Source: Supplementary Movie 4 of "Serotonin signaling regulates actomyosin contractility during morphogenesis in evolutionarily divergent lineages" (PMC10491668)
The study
The authors alter serotonin synthesis or serotonin receptors in early embryos and examine Myosin II, cell junctions and tissue movement. In Drosophila they film the ectoderm on the side of the embryo during germ-band extension, when the tissue narrows dorsal-ventrally and lengthens anterior-posteriorly.

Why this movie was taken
It compares control embryos (top row) with Trh01 embryos (bottom row), which lack functional tryptophan hydroxylase, the rate-limiting enzyme for making serotonin, both maternally and zygotically. Left panels: sqh::mCherry, the Myosin II regulatory light chain. Right panels: Ecad::GFP, E-cadherin, outlining cell contacts. Both are shown in greyscale. Live 100X spinning-disk imaging; each frame is a maximum projection of 10 apical planes 0.5 µm apart, every 15 s. The printed clock runs from -05:00 to 20:00 (min:sec); what time zero marks is not stated for this movie. In the paper, vertical junctions are the dorsal-ventral-oriented ones. Scale bar 10 µm.

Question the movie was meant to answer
Does loss of Trh change the amount or distribution of Myosin II, at cell junctions or across the apical cell surface (medial pool), compared with control?

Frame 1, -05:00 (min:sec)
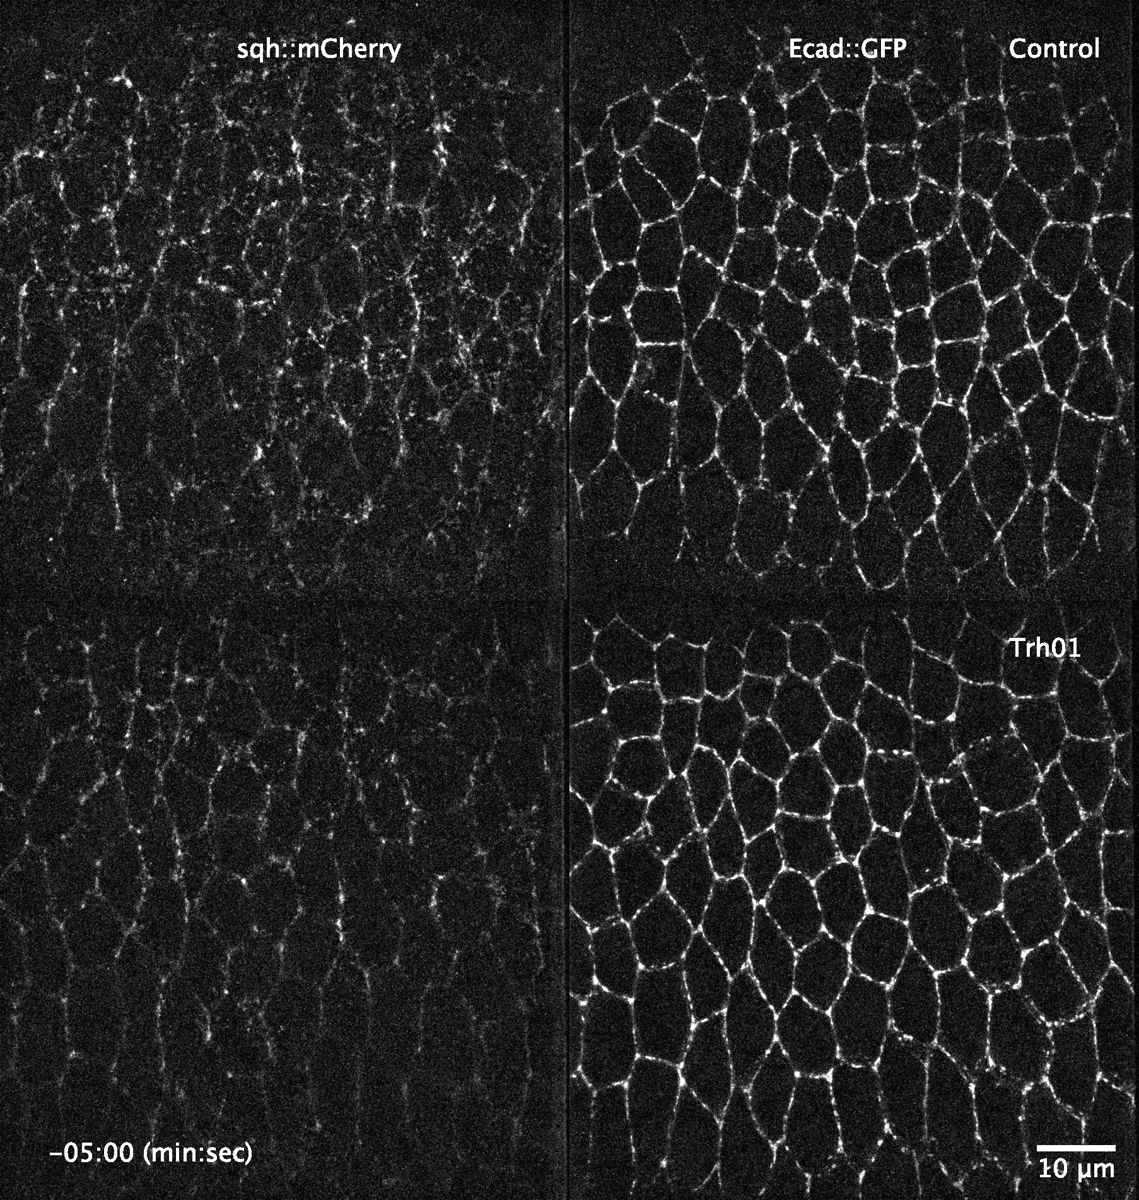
The ventrolateral ectoderm is a single-layered epithelium whose cells are joined apically by E-cadherin adhesions coupled to actin and Myosin II. Known work gives Myosin II two pools here: a medial apical pool that pulses and tugs on junctions, and a junctional pool enriched on vertical (dorsal-ventral) contacts. Together they shrink those contacts so that cells exchange neighbours and the tissue narrows and lengthens. Rho1 and Rho kinase, downstream of GPCRs and planar cues, set how much myosin is recruited. Removing Trh, and so serotonin synthesis, asks whether serotonin signalling tunes that recruitment.

At -05:00 both epithelia are intact, with E-cadherin outlining closed, mostly polygonal cells and clustering in puncta. Many cells are long dorsal-ventrally toward one edge of the field, probably stretched by the invaginating mesoderm. Myosin II is already planar polarised in both embryos, since sqh lies mainly along vertical contacts, sometimes linked across several cells. The control carries brighter junctional stretches and more medial speckles; in Trh01 the polarity is present but the signal is fainter and the apical surfaces emptier. This is one embryo of each genotype, so a small difference in stage or imaging depth could also contribute.

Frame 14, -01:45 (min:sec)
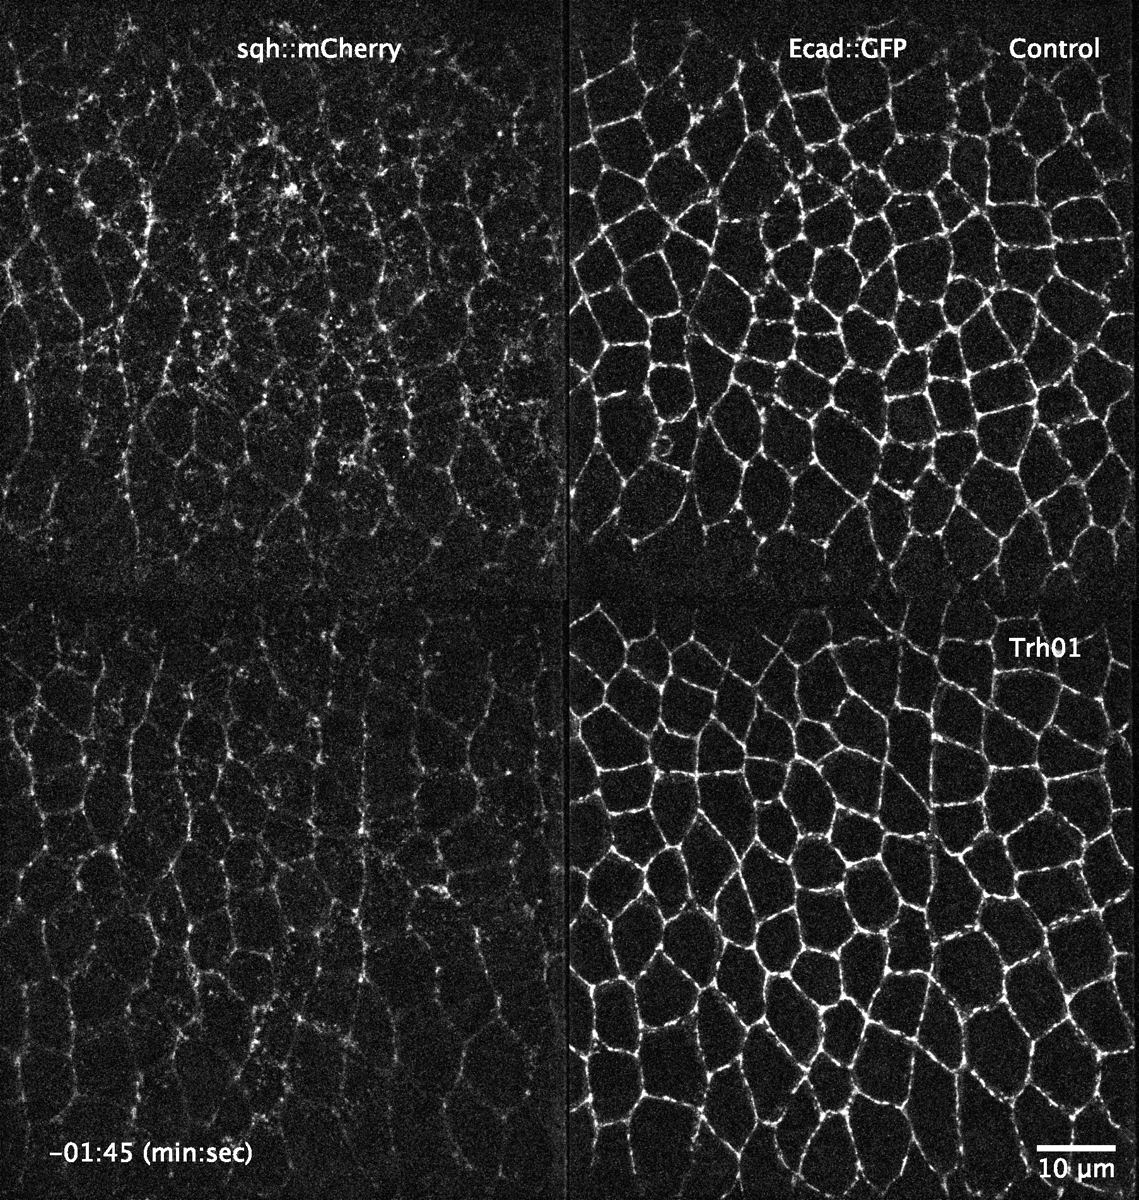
Both epithelia keep their actomyosin active and planar polarised, but the control recruits more Myosin II to its apical surfaces. There, medial sqh patches flare and fade over tens of seconds among the small cells mid-field, as expected of pulsed Rho1-driven contractility, while bright stretches persist on vertical junctions. In Trh01, sqh settles into thin, fairly continuous vertical lines spanning several cells, with few medial foci. So polarity cues still work without serotonin synthesis, and the deficit looks like one of amount in both pools, most obviously the medial one. E-cadherin remains at least as crisp in Trh01, making a gross loss of focus less likely, though one embryo per genotype cannot settle this.

Both sheets shift toward the edge where cells were elongated, probably still drawn ventrally by the mesoderm. Short contacts and near four-way vertices appear in both, suggesting intercalation is beginning; Trh01 junctions are evidently still being remodelled despite weaker myosin.

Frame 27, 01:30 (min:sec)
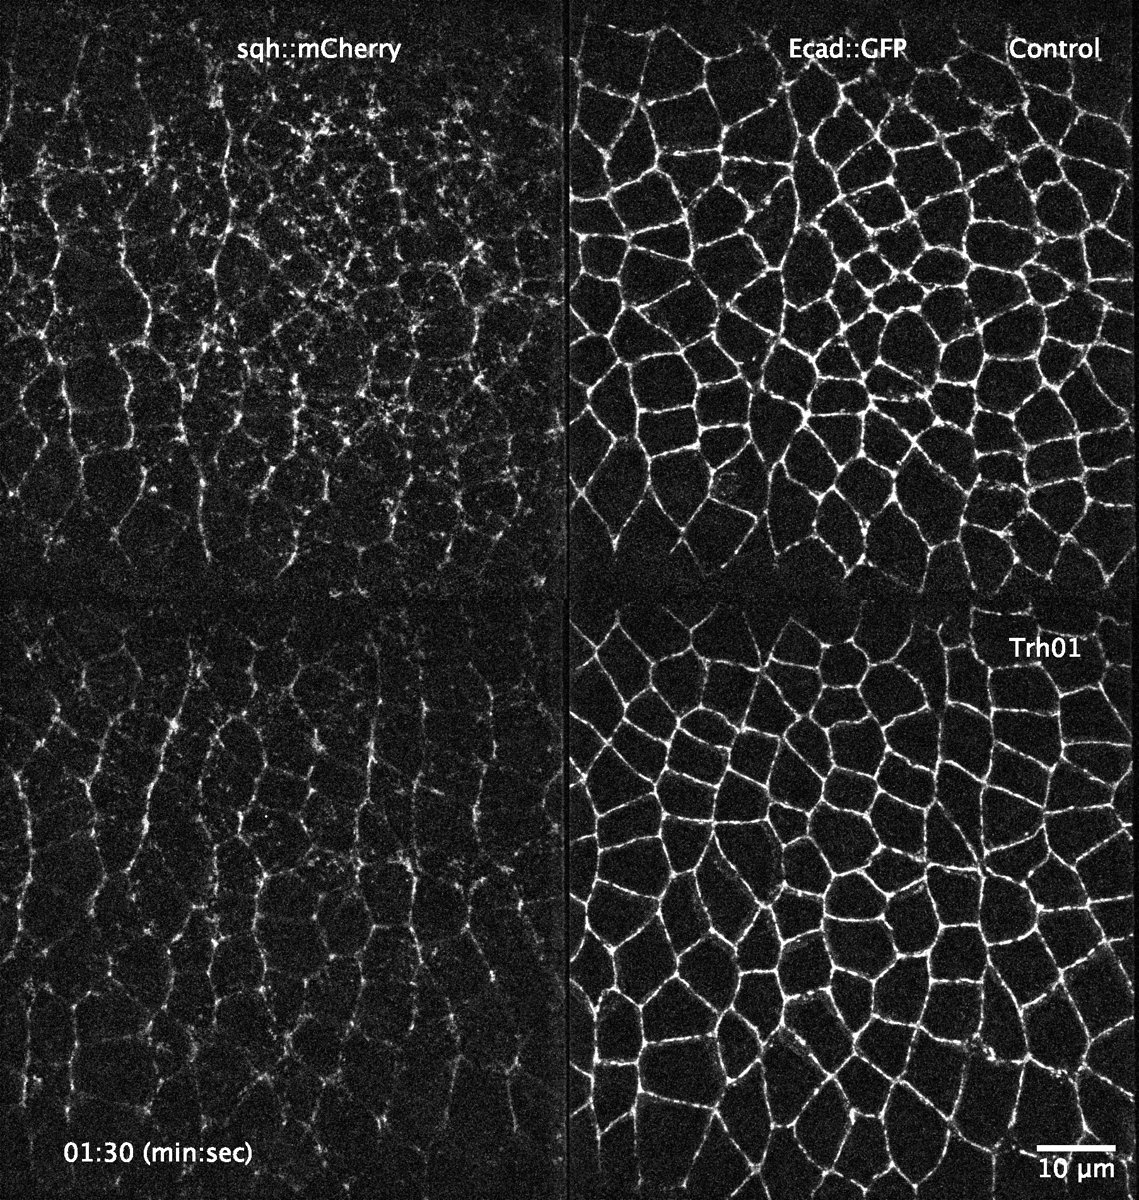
The control ectoderm builds up its medial actomyosin network over these three minutes, while Trh01 gains little. In the control, sqh foci merge into a changing meshwork over neighbouring apices, roughly doubling the apical area they cover. That region includes a group of small cells whose E-cadherin outlines deform and sometimes flatten, probably because the medial network is pulling on their junctions. Bright vertical cables persist alongside it, so medial recruitment adds to planar polarity rather than replacing it.

Trh01 apices stay nearly empty of foci, yet vertical cables spanning several cells remain and some brighten. The medial deficit is therefore now clearer than the junctional one, consistent with serotonin signalling amplifying Rho1 activity, though the movie does not measure that pathway.

Cells already exchange neighbours in Trh01: one four-way vertex opens into a new contact about 2 µm long, so intercalation can proceed with little medial myosin. Both sheets flow along the anterior-posterior axis, by about 9 µm mid-field in the control and 5 µm in Trh01, while also moving toward the presumed ventral edge. E-cadherin stays continuous in Trh01, so its weak medial myosin does not reflect lost adhesion.

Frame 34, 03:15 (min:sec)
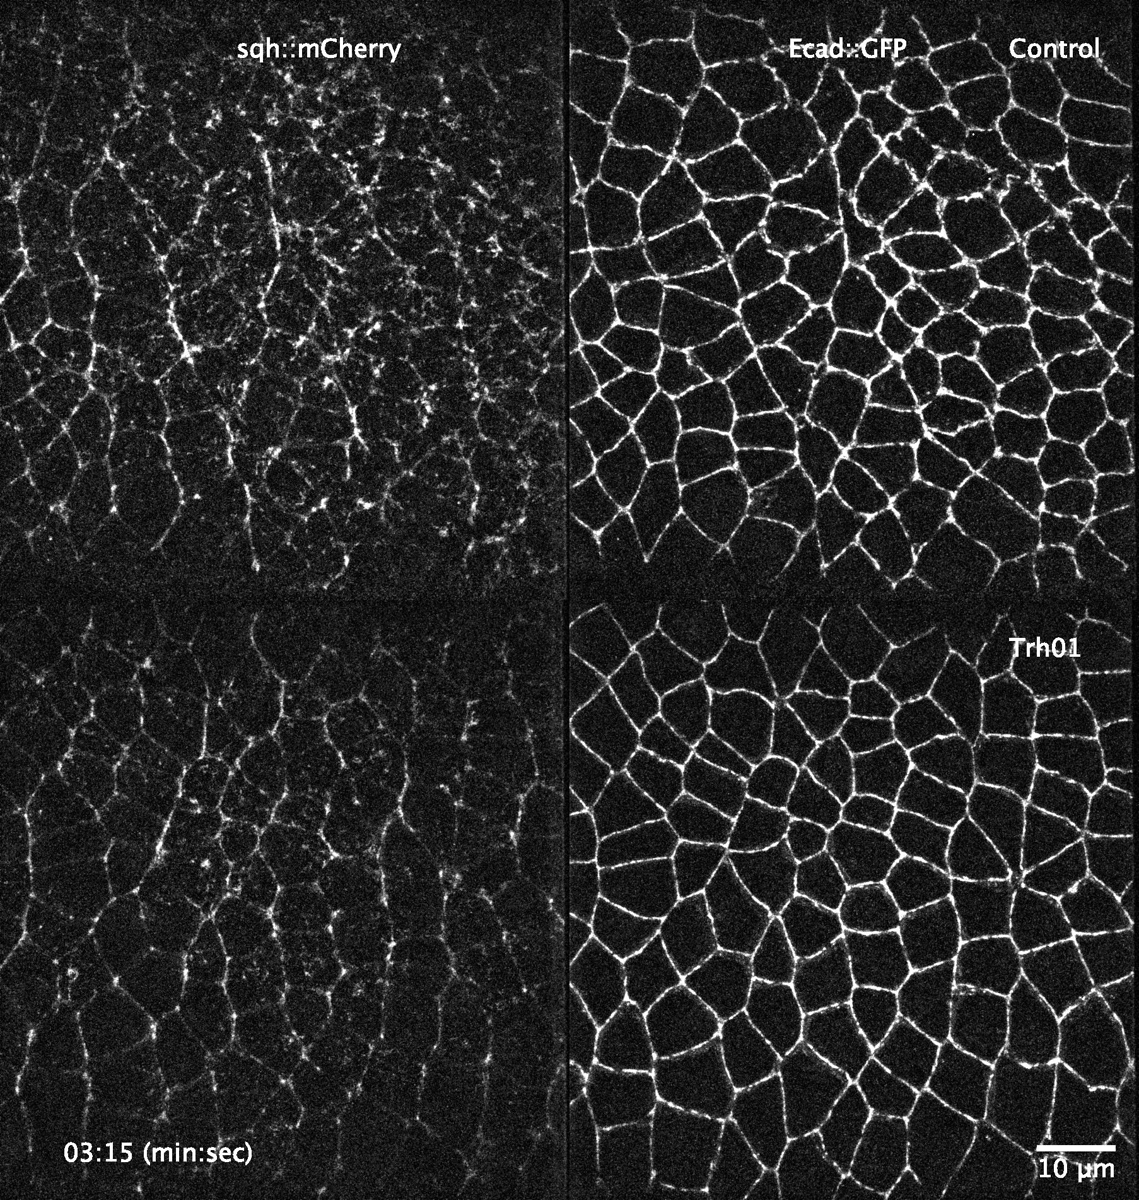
The control ectoderm sustains its medial actomyosin network and still flows faster along the anterior-posterior axis than Trh01. Sqh foci and filaments keep rearranging across many control apices, while strong vertical cables persist. A control contact that had shrunk away by 01:30 is replaced by a new one about 2 µm long between the former dorsal and ventral neighbours, so intercalation is under way here too. E-cadherin contacts among the small control cells become wavy and unevenly punctate, probably because pulsing medial networks pull on them unequally, though local slack or membrane folding could also bend them. Trh01 contacts stay straighter and smoother.

Trh01 now gathers modest medial foci over some small mid-field cells, so its apices are no longer nearly empty. Serotonin synthesis therefore seems to tune how much myosin is recruited rather than permit recruitment at all; a developmental lag remains possible. Its thin vertical cables still mark intact planar polarity.

Tracked control contacts travel about 6 µm, versus roughly 1.5–4.5 µm in Trh01. Weaker contractility could slow the flow, but this rate also depends on embryo stage, position along the axis and pull from the posterior midgut.

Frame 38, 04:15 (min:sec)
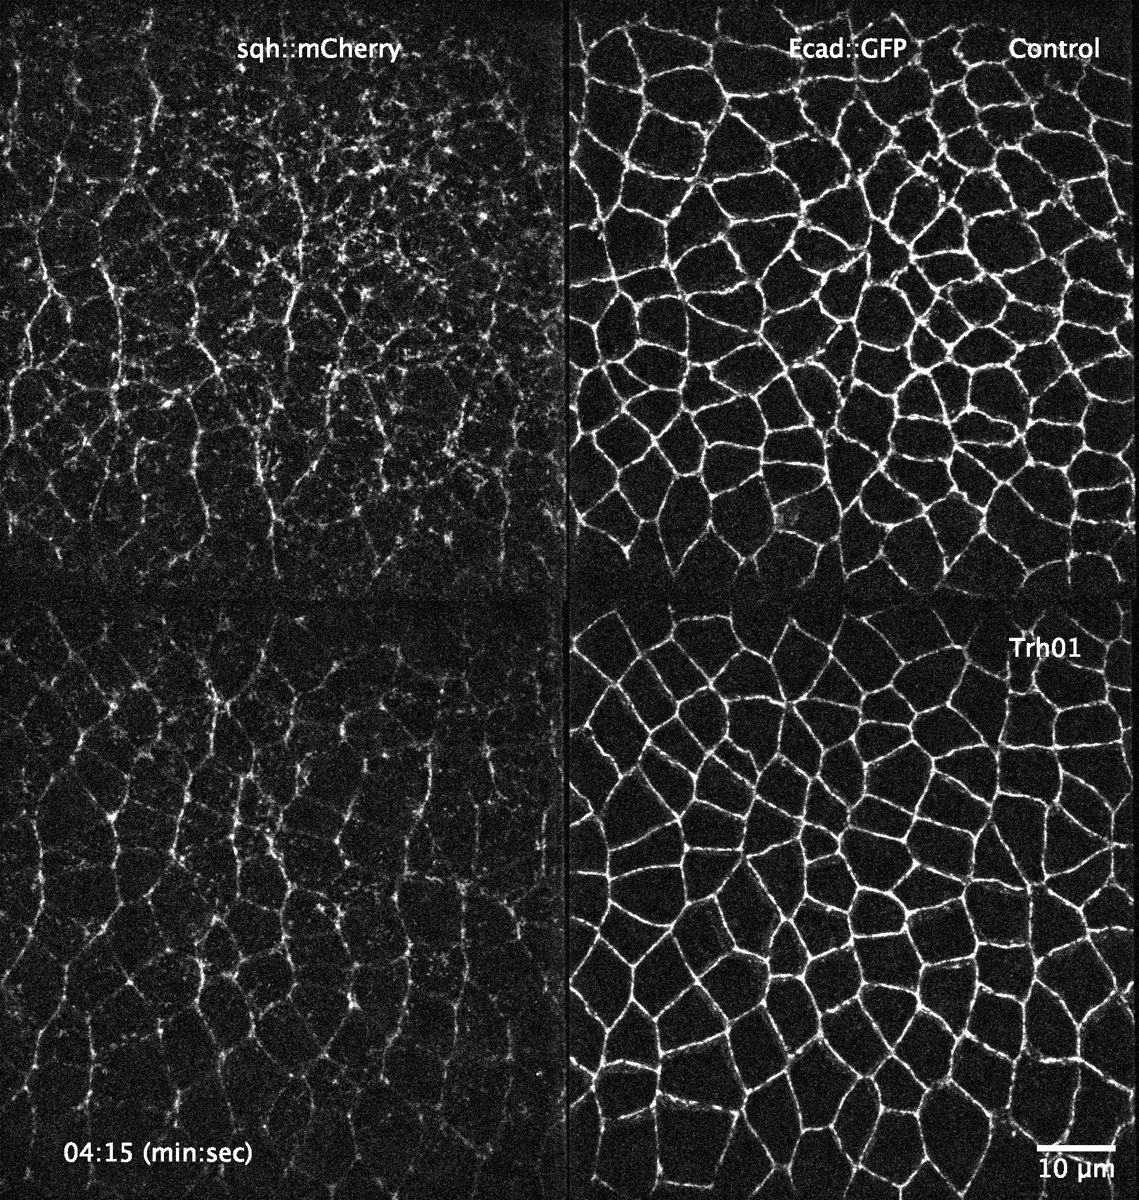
The control ectoderm keeps pulsing and being carried along the anterior-posterior axis. Its medial sqh meshwork is rebuilt continually, and some E-cadherin contacts among the small cells crumple while previously ragged neighbours become smoother within this minute. This reversibility fits local, alternating pulls from medial actomyosin better than progressive junction loss. One mid-field apex also appears to narrow, its outline becoming irregular, probably a contractile pulse. Long vertical cables meanwhile persist and travel with the tissue.

In Trh01, the medial foci seen earlier over the small cells change position and do not grow into a comparable meshwork. Sqh instead remains mainly on vertical contacts, with brighter stretches mid-field. Myosin turnover and polarity therefore continue without serotonin synthesis, while the medial deficit persists and is less easily dismissed as a brief lull.

The flow difference also persists: tracked contacts move at about 3.6 µm per minute in the control and 1.7 µm per minute in Trh01, close to their rates in the previous interval. Weak contractility could hold Trh01 back, but forces from outside the field may contribute much of this movement.

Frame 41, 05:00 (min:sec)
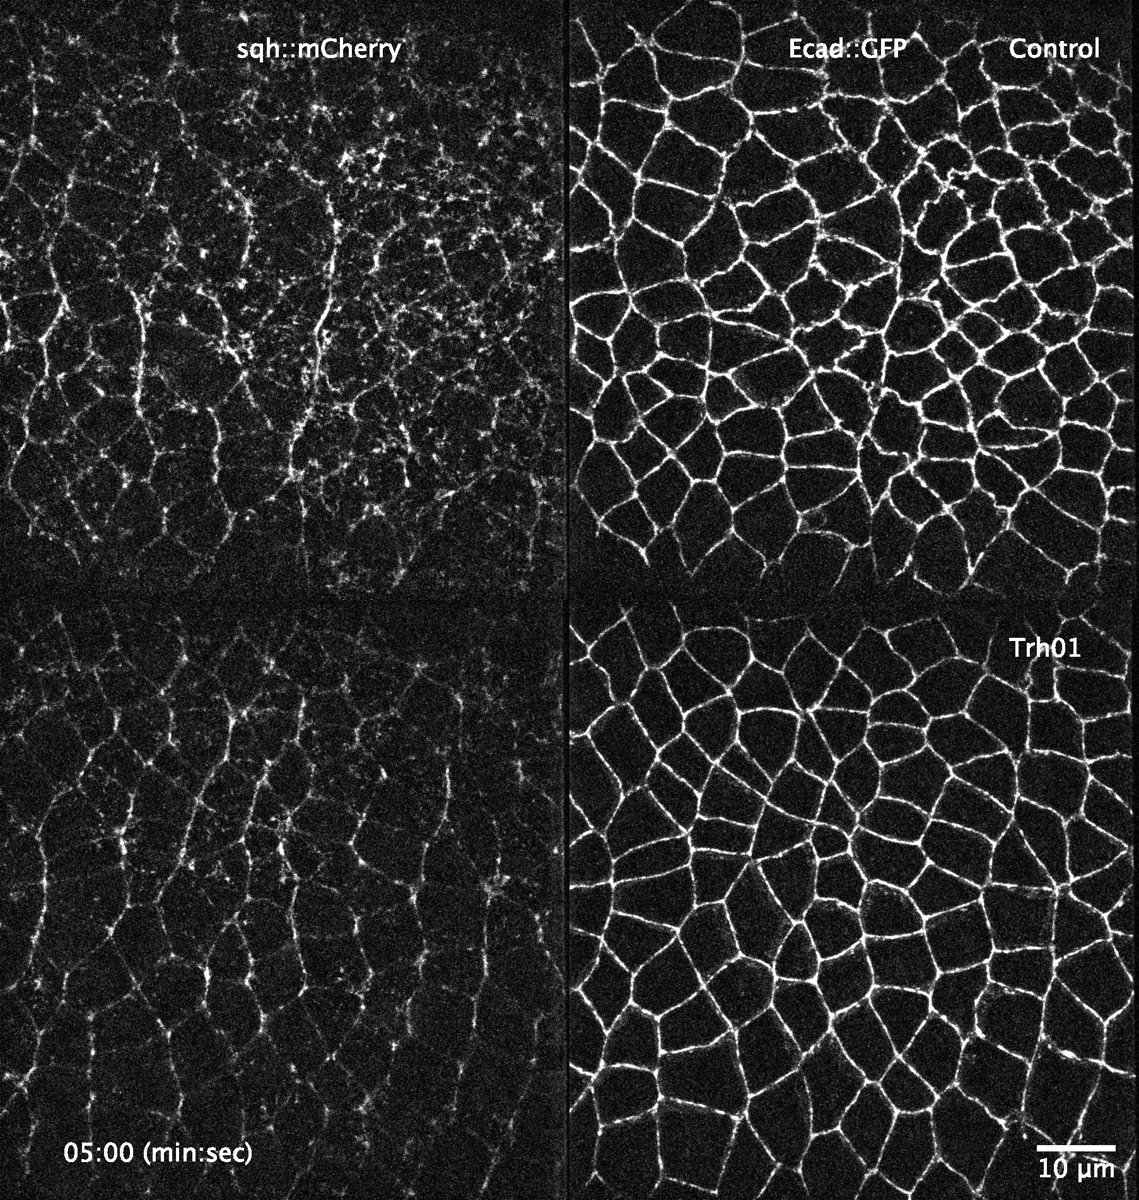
The control ectoderm keeps remodelling its junctions under a strong medial myosin network, and one vertical cable mid-field consolidates. Sqh there brightens into an almost continuous line over several cells as it is carried along. Next to it, contacts of a cell that was fairly smooth-edged become jagged within 45 s, close to dense sqh foci, while the small cells further dorsally stay crumpled. This supports uneven medial pulling, although slack membrane remains possible. E-cadherin contacts stay continuous, so the sheet deforms without opening.

In Trh01, a small medial cluster over mid-field cells brightens briefly and then weakens, so apical pulses still occur but do not build into a meshwork. Sqh also concentrates at a vertex where several E-cadherin contacts converge, probably a site of neighbour exchange.

Control contacts move about 3–4 µm. Trh01 contacts move roughly 1 µm at one end of the field and 3 µm at the other, so that sheet is probably stretching along the anterior-posterior axis despite low medial myosin.

